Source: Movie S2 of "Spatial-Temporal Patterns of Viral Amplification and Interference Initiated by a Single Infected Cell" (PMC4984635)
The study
The authors infect BHK-21 (baby hamster kidney) cells in suspension with vesicular stomatitis virus (VSV), with or without its defective interfering particles (DIPs, virus-like particles lacking essential viral genes). They plate a few infected cells among many uninfected ones, cover the monolayer with agar, and follow infection from single starting cells.

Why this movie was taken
It is one of the example time lapses of infection on the monolayer. The recombinant VSV expresses red fluorescent protein (DsRed-Express), shown here in grey; it reports viral gene expression. Uninfected cells are unlabelled and the DIPs carry no functional reporter. The starting cell received about 30 virus particles, most likely together with DIPs; the exact DIP dose of this example is not stated. Single panel, wide-field fluorescence, 4x magnification, one frame every 2 h; printed clock 3 h to 27 h after infection. Scale bar 200 µm.

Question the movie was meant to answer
When does viral reporter signal appear, and how is it distributed in space and time around the starting cell?

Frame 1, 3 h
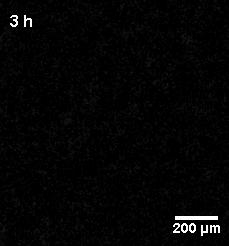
The system is a confluent sheet of BHK-21 cells under agar, seeded with a starting cell that has already taken up about 30 VSV particles, most likely with DIPs among them. VSV normally enters by endocytosis, and its glycoprotein fuses with the endosome membrane to release the negative-strand RNA genome. The packaged viral polymerase then transcribes it in the cytoplasm, here including the DsRed-Express gene, before new genomes are copied and progeny bud from the plasma membrane. Agar limits bulk flow, so progeny should mostly reach nearby cells. BHK-21 cells are known to mount a poor interferon response, so restraint on spread would come largely from the DIPs, whose short genomes compete for polymerase and capsid proteins supplied by intact virus. The movie asks when reporter appears and how far it travels despite that competition.

At 3 h no cell shows DsRed above the background, neither a starting cell nor any neighbour. The uninfected monolayer is unlabelled, so this darkness does not mean cells are absent. The starting cell is probably in early transcription and replication, with too little reporter made and matured to detect; DIP interference could be delaying it further, but one dark frame cannot separate these.

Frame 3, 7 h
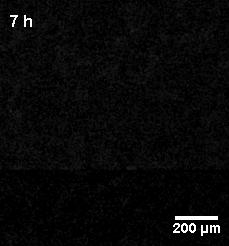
The infection still gives no convincing DsRed signal: through 5 h and 7 h, no cell stands clearly above background. One faint speck at 7 h lies right on a straight image seam where the background steps, so it cannot be counted as a reporter-positive cell unless it persists and brightens.

This silence is not yet evidence of a delay. In BHK-21 cells infected with VSV alone, viral protein synthesis is usually under way by this time, but in plaques started by single cells without DIPs the same kind of reporter was first detected only at about 7 h (PMC5600374). The starting cell may therefore simply be approaching detection, or DIP genomes may be diverting polymerase and nucleocapsid protein from full-length genomes and leaving fewer templates for DsRed mRNA. Weak sensitivity at low magnification could also hide modest expression. The dark neighbours do not rule out early spread, since newly infected cells would need hours to make visible reporter.

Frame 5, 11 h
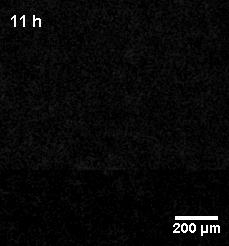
The infection remains below detection: through 9 h and 11 h no cell shows DsRed above background. The faint speck at 7 h did not brighten or hold its place, and the 11 h streak lies elsewhere on the same image seam, so neither counts as an infected cell.

The longer silence makes slow DsRed maturation alone a weaker explanation, because BHK-21 cells infected with VSV alone typically make abundant viral protein well before 11 h. The starting cell is probably holding few full-length genomes, with DIP templates taking much of the polymerase and nucleocapsid protein, so DsRed mRNA stays scarce. Such a cell may still release some intact virus along with DIPs, seeding neighbours that are not yet visible. A starting cell outside the field, or one that died early, would look equally dark. Where the first signal appears, in one cell or in several, will help narrow these possibilities.

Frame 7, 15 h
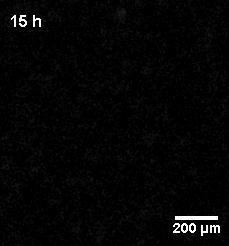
The infection has still produced no definite DsRed-positive cell by 15 h. One faint, diffuse patch now lies near the edge of the field, roughly 40-45 µm across, a size that one spread or blurred BHK-21 cell could fill. Unlike the earlier specks it sits away from any image seam and stands out from the other specks in the frame, but it is still dim and was absent at 13 h, so it is only a candidate. If it persists and brightens, it could be one cell, or a small group, beginning viral gene expression.

Several rounds of VSV infection could normally fit into this time in BHK-21 cells. Strong reporter expression has therefore not taken hold in the visible sheet, which fits DIP genomes outcompeting full-length ones in the starting cell. If that cell released a few intact particles late, a neighbour that received one with few or no DIPs could express DsRed more strongly than the starting cell did, but no such cell is visible yet.

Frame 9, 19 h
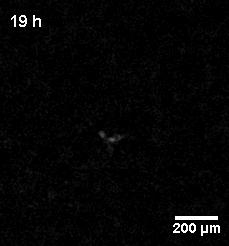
The infection now breaks its silence: a small group of adjoining cells near the middle of the field shows clear DsRed at 19 h. At 17 h the same site held at most a trace, no brighter than chance specks elsewhere. The group spans about 110 µm with two or three brighter spots and a fainter one, so it is probably three or four BHK-21 cells rather than one. Full-length genomes must be transcribing actively in them.

Several neighbours becoming clear within the same 2 h suggests a common source, most likely a dim starting cell that released some intact virus hours earlier. No one cell far outshines the others, as a strongly expressing founder would. Their unequal brightness could reflect different mixes of virus and DIPs, or different infection times. The starting cell may itself be among them, or may have divided before expressing reporter. This central focus makes a starting cell outside the field less likely.

The faint patch seen at 15 h had faded to noise level by 17 h and was gone at 19 h, so it did not become an early infected group.

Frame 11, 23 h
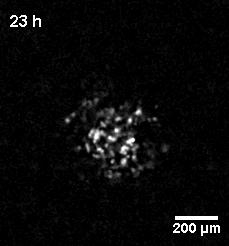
The infection has become a spreading focus: dozens of BHK-21 cells now express DsRed, and the positive area has widened from about 120 µm at 19 h to roughly 230 µm at 21 h and over 400 µm at 23 h. The edge gained several cell widths in each 2 h step, too fast for a full VSV cycle in each successive cell. Many of these cells were therefore probably infected hours earlier by virus diffusing locally, and are now crossing detection in turn, which supports the earlier idea of hidden spread.

Cells lit at 21 h have brightened, and many at the rim are dimmer, as expected if they were infected later. Yet bright cells also stand at the rim, and dim or dark gaps persist inside, especially on one flank. Infection age alone does not explain this patchiness; DIP-rich coinfection could, as could uninfected or dying cells. Many bright cells look compact, perhaps rounding as viral matrix protein disrupts the cytoskeleton.

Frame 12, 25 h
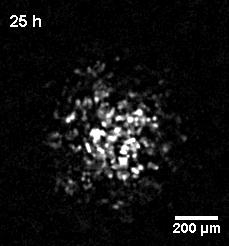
The infection keeps spreading outward while cells already positive go on accumulating DsRed. The positive area widens from under 500 µm to roughly 650-750 µm, its edge advancing about 100 µm in 2 h. That is again too fast for a full VSV cycle in each successive cell, so the new, mostly dim rim cells were probably infected hours earlier by diffusing progeny.

Many bright cells at 23 h are still in place and brighter, with no dark, cleared centre, so death has not visibly emptied the core. Several are now saturated, which hides differences among them. Some flank gaps have filled with dim cells, so those were late or weak expressers rather than lastingly protected.

The front remains ragged, with small clusters ahead of dark stretches, and some cells deep inside stay dim. Uneven local mixtures of virus and DIPs could produce this, though chance infection could too. Several bright cells remain elongated, which weakens the earlier suggestion of rounding.

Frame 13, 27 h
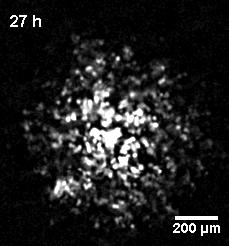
The infection is still expanding at a similar pace: the DsRed-positive area now spans roughly 900 µm, its edge having gained about another 100 µm, with dim new cells scattered around most of the rim. This steady advance gives no sign that DIPs have halted spread. After the long silence, enough intact virus is evidently infecting new cells.

Inside the focus, several central cells and dimmer cells between them have brightened into one saturated mass about 140 µm wide. This is probably neighbouring cells accumulating DsRed, though saturation would also hide clumping or fusion. The core remains bright, without a broad cleared centre.

Brightening is uneven. One dim cluster on the lower flank has risen several-fold and its brightest cells now match the core, while a band roughly 80 µm wide on its inner side stays mostly dim or dark, with bright cells again nearer the core. Brightness therefore does not simply follow distance from the origin. A cluster founded by virus with few DIPs could explain this, but reporter alone cannot show DIP content.

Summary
VSV enters a cell, transcribes its genome in the cytoplasm together with the DsRed gene, copies the genome and buds progeny, which agar should keep mostly local. DIPs coinfecting a cell compete for the polymerase and capsid protein made by intact virus. From 3 h to 17 h no cell was convincingly DsRed-positive; faint patches at 7, 11 and 15 h did not persist, and the later focus held at most a noise-level trace at 17 h. At 19 h a few adjoining BHK-21 cells were clearly positive together, across about 110 µm. The infection then spread as one ragged focus, roughly 230 µm wide at 21 h, over 400 µm at 23 h, 650-750 µm at 25 h and about 900 µm at 27 h. Cells already positive kept brightening while dim ones appeared at the rim. The starting cell probably released some intact virus while still below detection, and progeny had probably reached outlying cells hours before those cells lit up. Spread had not stopped by 27 h, and the core had not cleared.

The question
Viral reporter first appears clearly between 17 h and 19 h, in several neighbouring cells rather than one. It then expands in all directions as a patchy, irregular focus, brightest centrally and mostly dim at the rim, with dim or dark gaps inside and a bright outlying cluster. For this example, the movie answers the timing and distribution clearly, within 2 h sampling and detection limits. In the paper's companion movie of a round, fast plaque, a faint spot appears at 7 h and one bright founder leads its neighbours at 9-11 h, so this focus is about 10 h late and lacks an obvious founder. In later work on the same virus and cells, plaques without DIPs were detected at 7 h, and DIPs in the starting cell delayed and slowed spread (PMC5600374). A DIP-caused delay is therefore likely here, but the movie cannot prove it: DIPs are unlabelled, the dose in this example is not stated, and the starting cell is never identified.

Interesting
1. The outline advances about 50-55 µm per hour once visible, against about 70 µm per hour measured the same way in the companion round plaque. The long delay therefore eases into a front only modestly slower than normal, perhaps because intact virus increasingly reaches cells with few DIPs. New positive cells include small clusters ahead of dark stretches, so hidden earlier infection is likely. Neutralising antibody added at successive times, or stiffer agar, would test when and how outlying cells are infected.

2. A cluster on the lower flank brightens to near core level by 27 h, while a band of cells just inside it stays mostly dim. It might descend from virus carrying few DIPs; chance timing is equally possible, so confidence is low. Picking cells and quantifying full-length and DIP genomes, or a DIP carrying a second reporter, would test this.

3. The core stays bright 8 h after first signal, and a saturated mass forms where the first positive cells appeared. The companion round plaque also keeps a bright core 8-10 h after first signal and fades there only gradually later, so this retention gives no evidence that DIPs slow killing. Cells merging into one mass could be crowding, clumping or fusion. Shorter exposures with membrane, nuclear and death dyes, followed for longer and with and without DIPs, would distinguish these.

